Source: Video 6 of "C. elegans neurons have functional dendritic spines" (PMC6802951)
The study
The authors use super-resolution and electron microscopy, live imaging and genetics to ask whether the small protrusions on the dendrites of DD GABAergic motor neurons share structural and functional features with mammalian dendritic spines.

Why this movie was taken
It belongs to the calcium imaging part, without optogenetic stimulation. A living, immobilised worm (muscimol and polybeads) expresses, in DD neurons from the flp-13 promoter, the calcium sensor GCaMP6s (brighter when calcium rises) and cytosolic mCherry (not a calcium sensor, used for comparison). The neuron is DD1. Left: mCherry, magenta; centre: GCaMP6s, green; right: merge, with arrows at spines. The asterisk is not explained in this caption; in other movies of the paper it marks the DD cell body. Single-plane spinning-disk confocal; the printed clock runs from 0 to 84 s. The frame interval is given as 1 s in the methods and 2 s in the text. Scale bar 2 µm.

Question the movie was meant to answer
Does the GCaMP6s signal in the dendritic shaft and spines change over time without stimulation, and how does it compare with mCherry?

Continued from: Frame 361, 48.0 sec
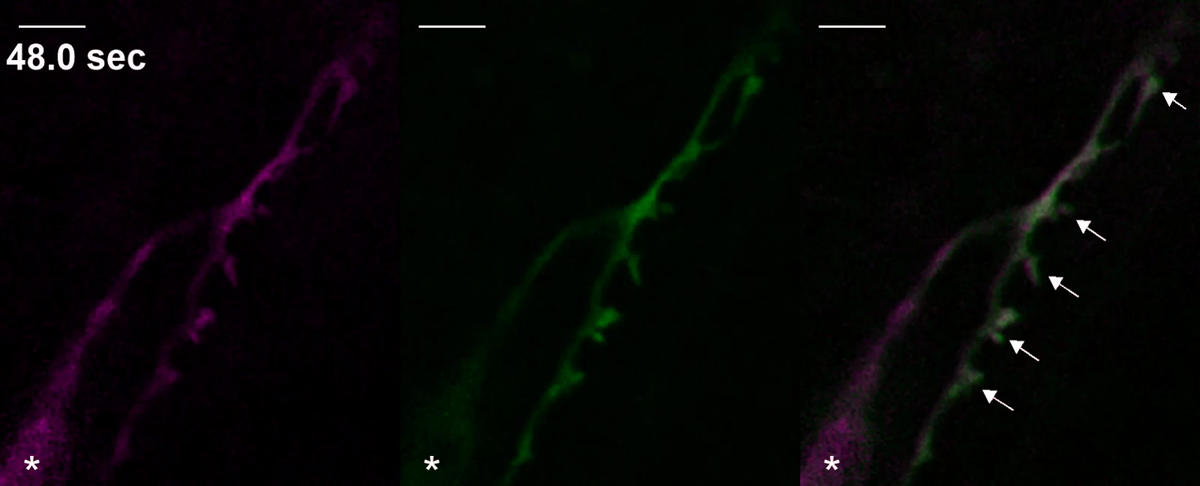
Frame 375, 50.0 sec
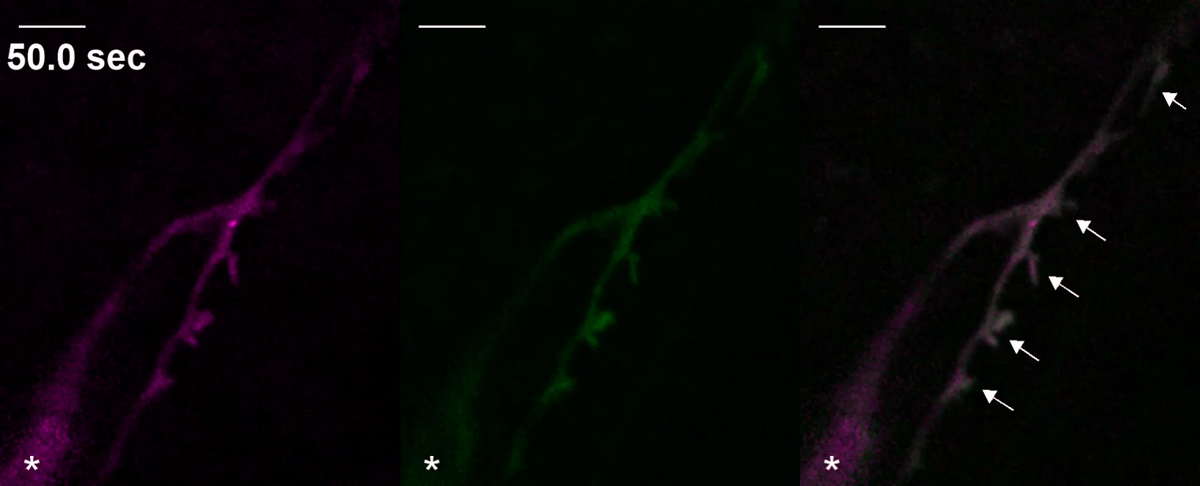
DD1 has turned from calcium entry to clearance: between 48 and 50 s GCaMP6s falls through the junction, the spine-bearing limb and its spines, while mCherry brightens along that limb as it comes back into sharper focus. Because better focus should have raised both signals, the calcium drop is real and probably larger than it looks. The limb beyond the junction dims in both channels, so its loss is partly defocus.

The dendrite springs back to nearly its resting length within this one step, although much of the calcium signal remains, so the contraction ends before calcium clears.

The slender and lobed spines fade with their shaft, again showing no separate spine recovery, and the lobed spine keeps the clearest signal. At the start of the process toward the soma GCaMP6s holds or brightens slightly, but mCherry there recovers about threefold as focus returns, so calcium is falling there too. This rise lasted only about 4 s before reversing, slightly shorter than the first, suggesting a briefer bout of depolarisation, with pumps, exchangers and ER uptake now dominant.

A bright mCherry punctum reappears at the base of the spine-bearing limb; if it is the paused cargo, its absence at 46 s was a focus effect.

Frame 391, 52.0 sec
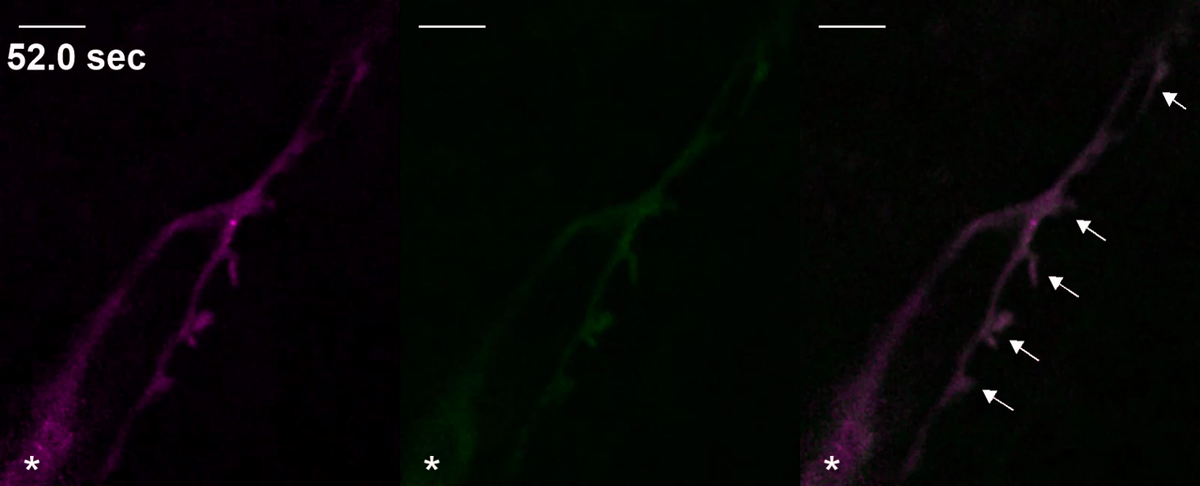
DD1 is rapidly clearing the calcium from its second event. Between 50 and 52 s GCaMP6s drops in both dendritic limbs, the junction, the spines and the start of the process toward the soma. mCherry largely holds in the dendrite and process start, so the process now clearly joins the calcium decline. After allowing for mCherry, each of the two steps since the peak removes roughly half of the dendrite's excess signal, whereas the first event began falling slowly and then steepened. Entry therefore probably stopped more abruptly this time, leaving pumps, exchangers and ER uptake, with slow unbinding from GCaMP6s probably setting part of the pace.

The slender, lobed and last arrowed spines all dim with their shaft to roughly a quarter to a third of their peak gain. They therefore show no prolonged calcium retention separate from the dendrite. The soma region behaves differently: it keeps more than half of its smaller gain while its mCherry holds. This fits a larger volume that clears more slowly, or continued calcium arrival by diffusion.

The mCherry punctum at the base of the spine-bearing limb stays in place, which fits paused cargo.

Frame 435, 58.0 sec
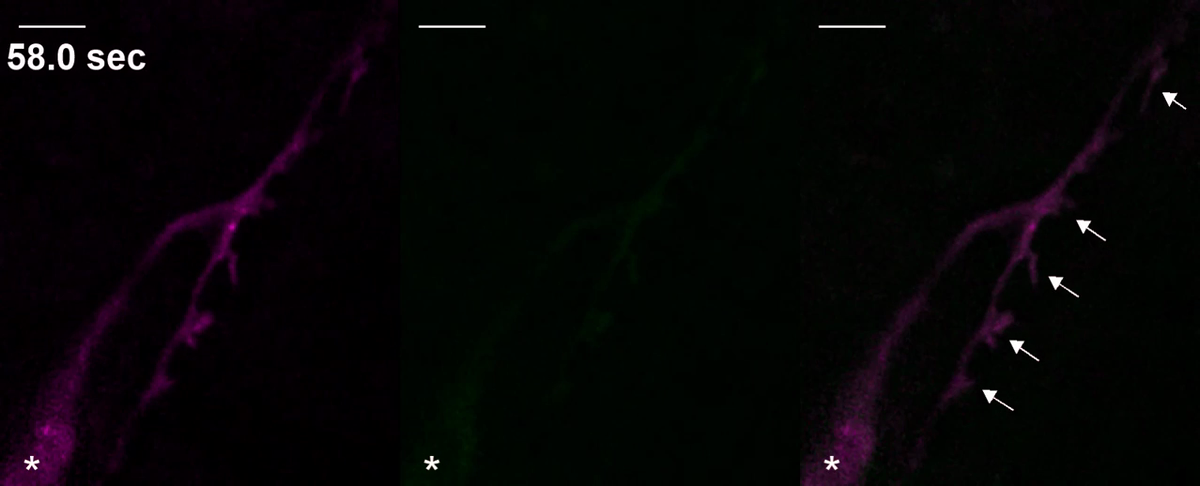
DD1 completes recovery from its second calcium event: GCaMP6s falls most between 52 and 54 s, then fades more slowly to a barely detectable level by 58 s in the dendritic limbs, junction and spines. mCherry still outlines these structures at similar brightness, so the loss reflects calcium clearance rather than defocus or bleaching. The fast fall and slow tail repeat the first recovery, as expected if entry has stopped while pumps, exchangers and ER uptake remove the residue and GCaMP6s slowly releases calcium.

The lobed spine's faint remnant fades with the shaft, so again no spine holds calcium for long by itself. The spines keep their basic shapes through the cycle, giving no sign that this brief calcium load remodels them.

The mCherry punctum at the base of the spine-bearing limb shifts only about 0.1 µm, consistent with cargo paused or tethered near the branch through both high and low calcium.

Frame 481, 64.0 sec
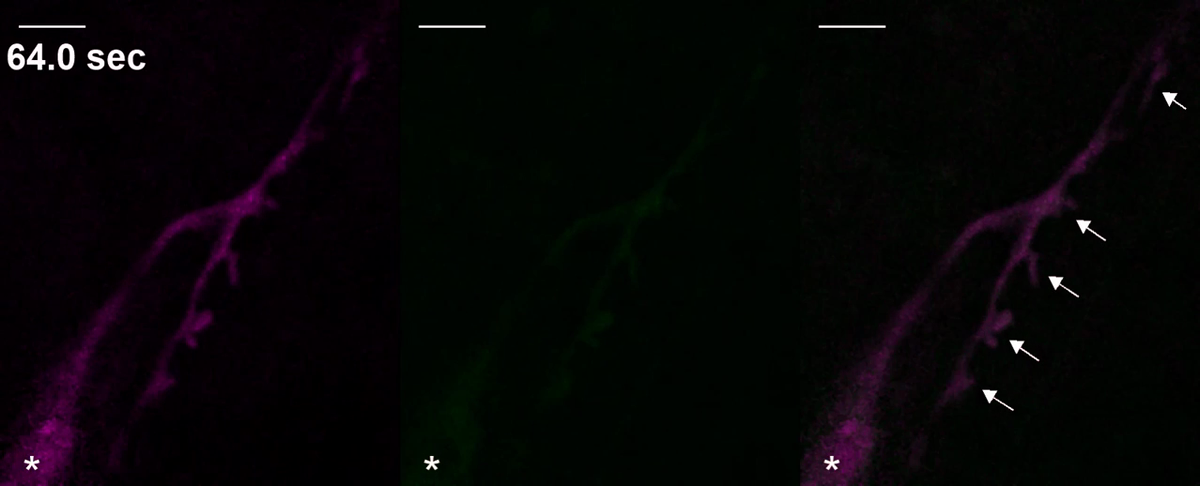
DD1 stays at rest after its second calcium event. GCaMP6s remains barely detectable in both limbs, the junction and the spines through 64 s, with only flicker-level changes at the junction and lobed spine, while mCherry still shows these structures in place. Calcium entry is therefore probably still low, with pumps and exchangers holding the baseline.

The cargo at the base of the spine-bearing limb now moves, so it was paused rather than permanently tethered. If it is one punctum, it travels toward the junction about 0.5 µm by 60 s and another 0.7 µm by 62 s, or roughly 0.2–0.35 µm/s. The neighbouring slender spine barely shifts, which argues for motor-driven transport over tissue drift. By 64 s the compact punctum has left the junction and a fainter one lies about 1.4 µm farther on, in the limb beyond it. If it is the same, the cargo has crossed the branch from one dendritic limb to the other and sped up to about 0.7 µm/s. Its departure during low calcium gives no sign that a calcium rise was needed to release it.

The lobed spine's outline looks smoother and more finger-like, but a slight focus change could explain this without remodelling.

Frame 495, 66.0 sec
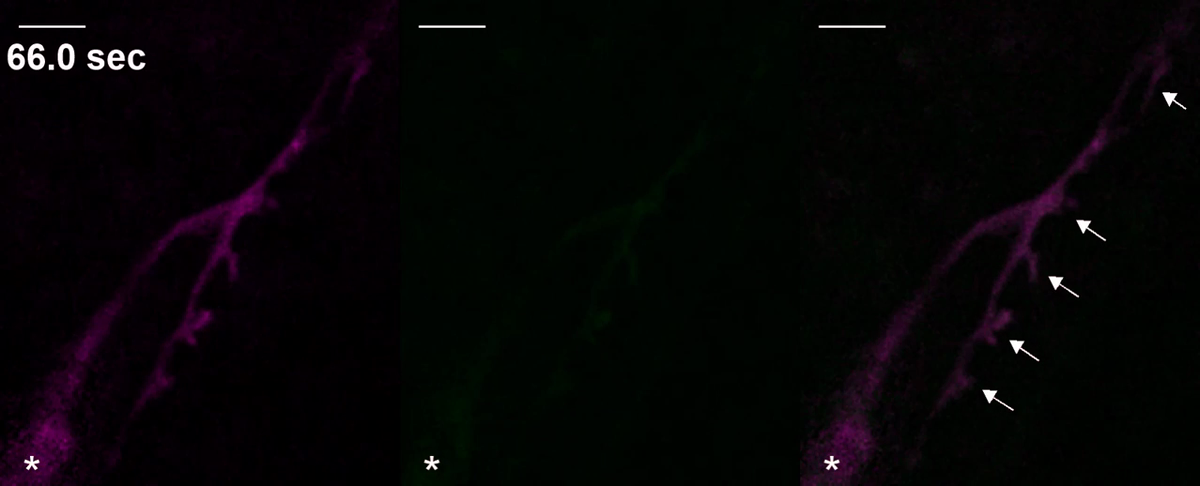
DD1 remains at rest, with GCaMP6s barely detectable through the junction, both limbs and the spines, and slightly fainter at the lobed spine and near the soma. mCherry also shifts in those places, and the slender and lobed spines look thinner while more shaft appears beyond the last arrowed spine. A small focus change therefore explains the spine outlines and probably the slight GCaMP6s loss better than spine remodelling or further calcium clearance.

Cargo transport probably continues at low calcium. A compact mCherry punctum now lies where the limb beyond the junction forks, about 0.5 µm past the fainter spot seen at 64 s. If it is the cargo that was at the junction at 62 s, it covered about 2 µm in 4 s, averaging 0.5 µm/s and slowing at the fork, within the range of motor-driven transport. The fork itself is often a little brighter than its surroundings, so local thickness or focus may add to the spot. It has no matching GCaMP6s spot, so it does not mark local calcium entry.

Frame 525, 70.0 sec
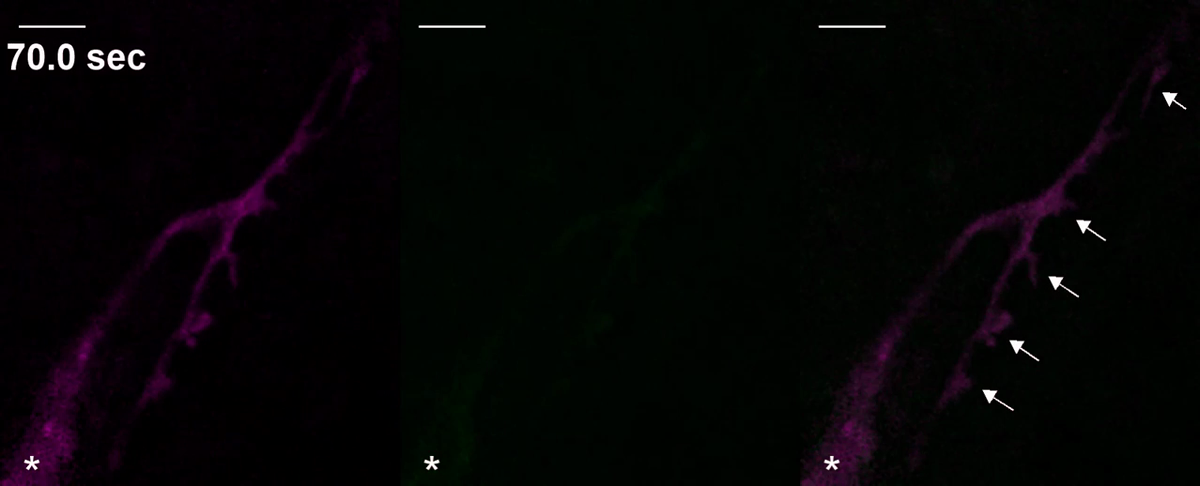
DD1 is still at rest 12 s after recovering from its second calcium event. GCaMP6s stays barely detectable in both limbs, the junction and the spines, with no transient in any spine, while mCherry still outlines the dendrite. Calcium entry probably remains low, with pumps and exchangers holding the baseline. The slightly fainter sensor signal is too small to separate from focus or bleaching.

Near the soma, mCherry brightens and spreads into the adjoining process without a GCaMP6s gain, which fits more of that region entering the focal plane. A compact mCherry punctum stands out there by 70 s, but the same stretch was already bright at 68 s, so it may have come into focus rather than arrived by transport.

The punctum at the fork of the limb beyond the junction is no longer distinct, so its fate after crossing the branch is unknown. The lobed spine shows its separate lobes again, supporting a focus effect over remodelling.

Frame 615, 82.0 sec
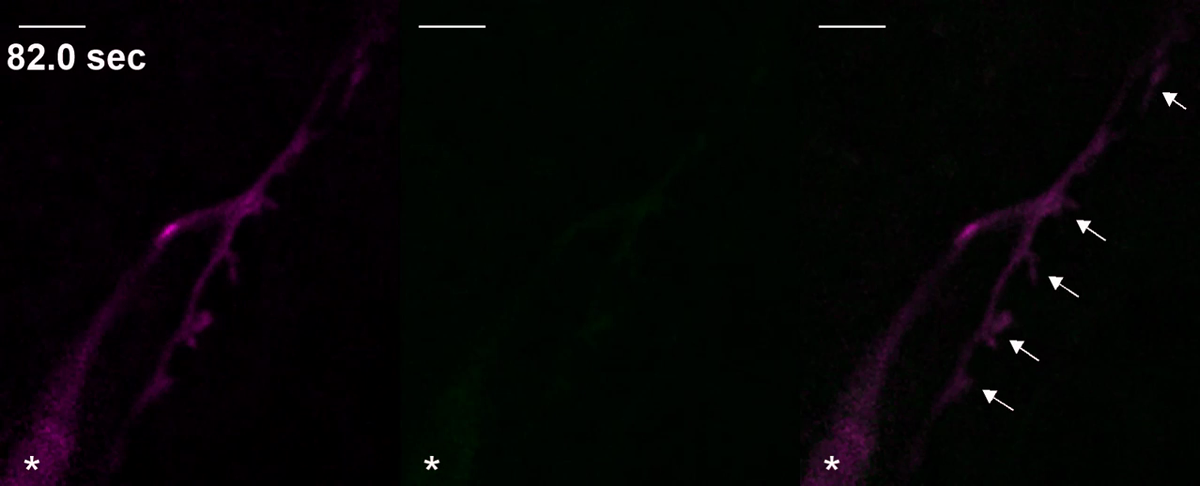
DD1 stays at calcium rest for a full 24 s after its second event ended. GCaMP6s remains barely detectable in both limbs, the junction and the spines, while mCherry still outlines them with their basic shapes unchanged, and the dendrite keeps its resting length. The first two rises began about 34–36 s apart, so a strict rhythm would have started a third by about 80 s. Its absence favours irregular bouts of input, probably cholinergic, over a fixed oscillator, though two events are few to judge from.

Cargo traffic probably goes on without calcium. An mCherry punctum reappears at 72 s at the fork of the limb beyond the junction, where one was seen at 66 s, so it may be cargo that paused there and left focus meanwhile. A distinct punctum then appears at the bend of the process by 76 s and stays put at 78 s. The two could be one cargo moving somaward at about 1 µm/s, but only a weak spot near the junction at 74 s links them, so separate cargoes are as likely. The punctum is lost at 80 s. The much brighter, elongated body now near the bend could be this cargo back in focus or another arriving. GCaMP6s shows no match, so it is not a calcium hotspot.

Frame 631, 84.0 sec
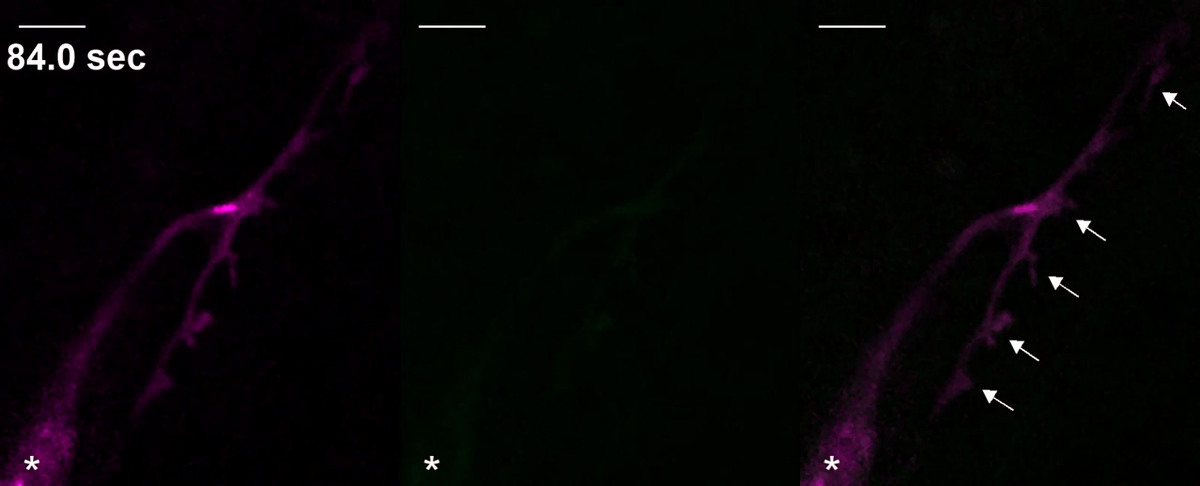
DD1 ends the recording at calcium rest, 26 s after its second event finished. GCaMP6s stays barely detectable in the shaft and spines, and its slight gain near the junction remains within resting flicker, so it is not a third rise. Over 84 s without stimulation, calcium rose twice, each time through both limbs and the spines together. mCherry also changed with movement and focus, up to about twofold in the spine-bearing limb, but far less than GCaMP6s and often in the opposite direction. The dendrite shortened briefly during both rises and was otherwise steady. This fits intermittent dendrite-wide depolarisation, probably from cholinergic input that also contracts muscle, although 2 s sampling could miss brief spine-only signals.

Cargo still moves at low calcium. If the bright mCherry body is the same one, it travelled about 1.8 µm from the bend toward the junction, or 0.9 µm/s, while nearby spines barely moved, favouring motor transport over drift. It has either reversed or is a new arrival from the soma side. Direction alone cannot identify the motor without microtubule polarity.

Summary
DD1 is a GABAergic motor neuron whose ventral dendrite receives cholinergic input, known from other work. Depolarisation there can open voltage-gated calcium channels; pumps, exchangers and ER uptake then restore rest. In this movie DD1 starts at low calcium. Without stimulation, GCaMP6s rises by 10 s through both dendritic limbs, the junction and the spines, is highest at about 12–14 s, falls from 16 s and is near baseline by 26–30 s. A second, similarly broad rise begins faintly at 44 s, reaches a peak about a third higher at 46–48 s, reverses by 50 s and clears by 58 s. DD1 then stays quiet to 84 s. The dendrite shortens during both rises, by 2–3% and then 9–10%, and regains nearly its resting length before calcium clears. The signal weakens toward the soma both times. Spines keep their basic shapes, and mCherry puncta move or pause at high and low calcium. Intermittent dendrite-wide depolarisation, probably from spontaneous cholinergic input that also contracts muscle, best fits these events, but the movie does not show their source or the channels involved.

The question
Yes: GCaMP6s changes over time in shaft and spines without stimulation, rising twice. mCherry is not perfectly steady: in the spine-bearing limb it climbs to about twice its starting level at 14 s, and it shifts again at 46–50 s, through focus and movement. Relative to mCherry, however, GCaMP6s across the dendrite rises about seven- to tenfold. At the junction and beyond it mCherry hardly changes at 10–12 s, and at 46 s it dims in much of the spine-bearing limb as GCaMP6s brightens. The movie therefore answers this clearly for one neuron, although raw spine brightness exaggerates some changes. Whether spines signal independently is answered only partly: they rise and fall broadly with the shaft, but 2 s steps and one focal plane could hide brief or spine-first signals.

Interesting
First, both calcium rises coincide with a brief shortening of the dendrite, and the larger rise comes with the larger shortening. Cholinergic motor neurons excite muscle and GABAergic motor neurons together (PMC2787625), so one bout of motor drive could cause both; tilt out of plane or independent movement are alternatives. I am sure of the coincidence in these two events, not of the cause. Imaging DD1, its cholinergic partners and muscle together, with those partners silenced or acetylcholine receptors removed, could test it. No third event follows within the 34–36 s that separated the first two, which suggests irregular bouts.

Second, calcium rises are strong in the dendrite but weak toward the soma, and after the second event the soma region clears more slowly. This could mean local dendritic entry with limited spread, and a larger volume or stronger buffering at the soma. I am fairly sure of the gradient, less of its cause, because focus and sensor level differ. Fast volumetric, ratiometric imaging with channel mutants could test it.

Third, mCherry puncta seem to travel both ways, mostly at 0.2–0.9 µm/s, and pause near the junction, without matching calcium spots. One appears to cross from the spine-bearing limb into the other at 58–66 s. They could be endolysosomes carried by motors, with the branch as a sorting point. Movement is likely; identity across 2 s steps is uncertain. Faster imaging with organelle and microtubule-polarity markers, plus kinesin or dynein mutants, could test it.

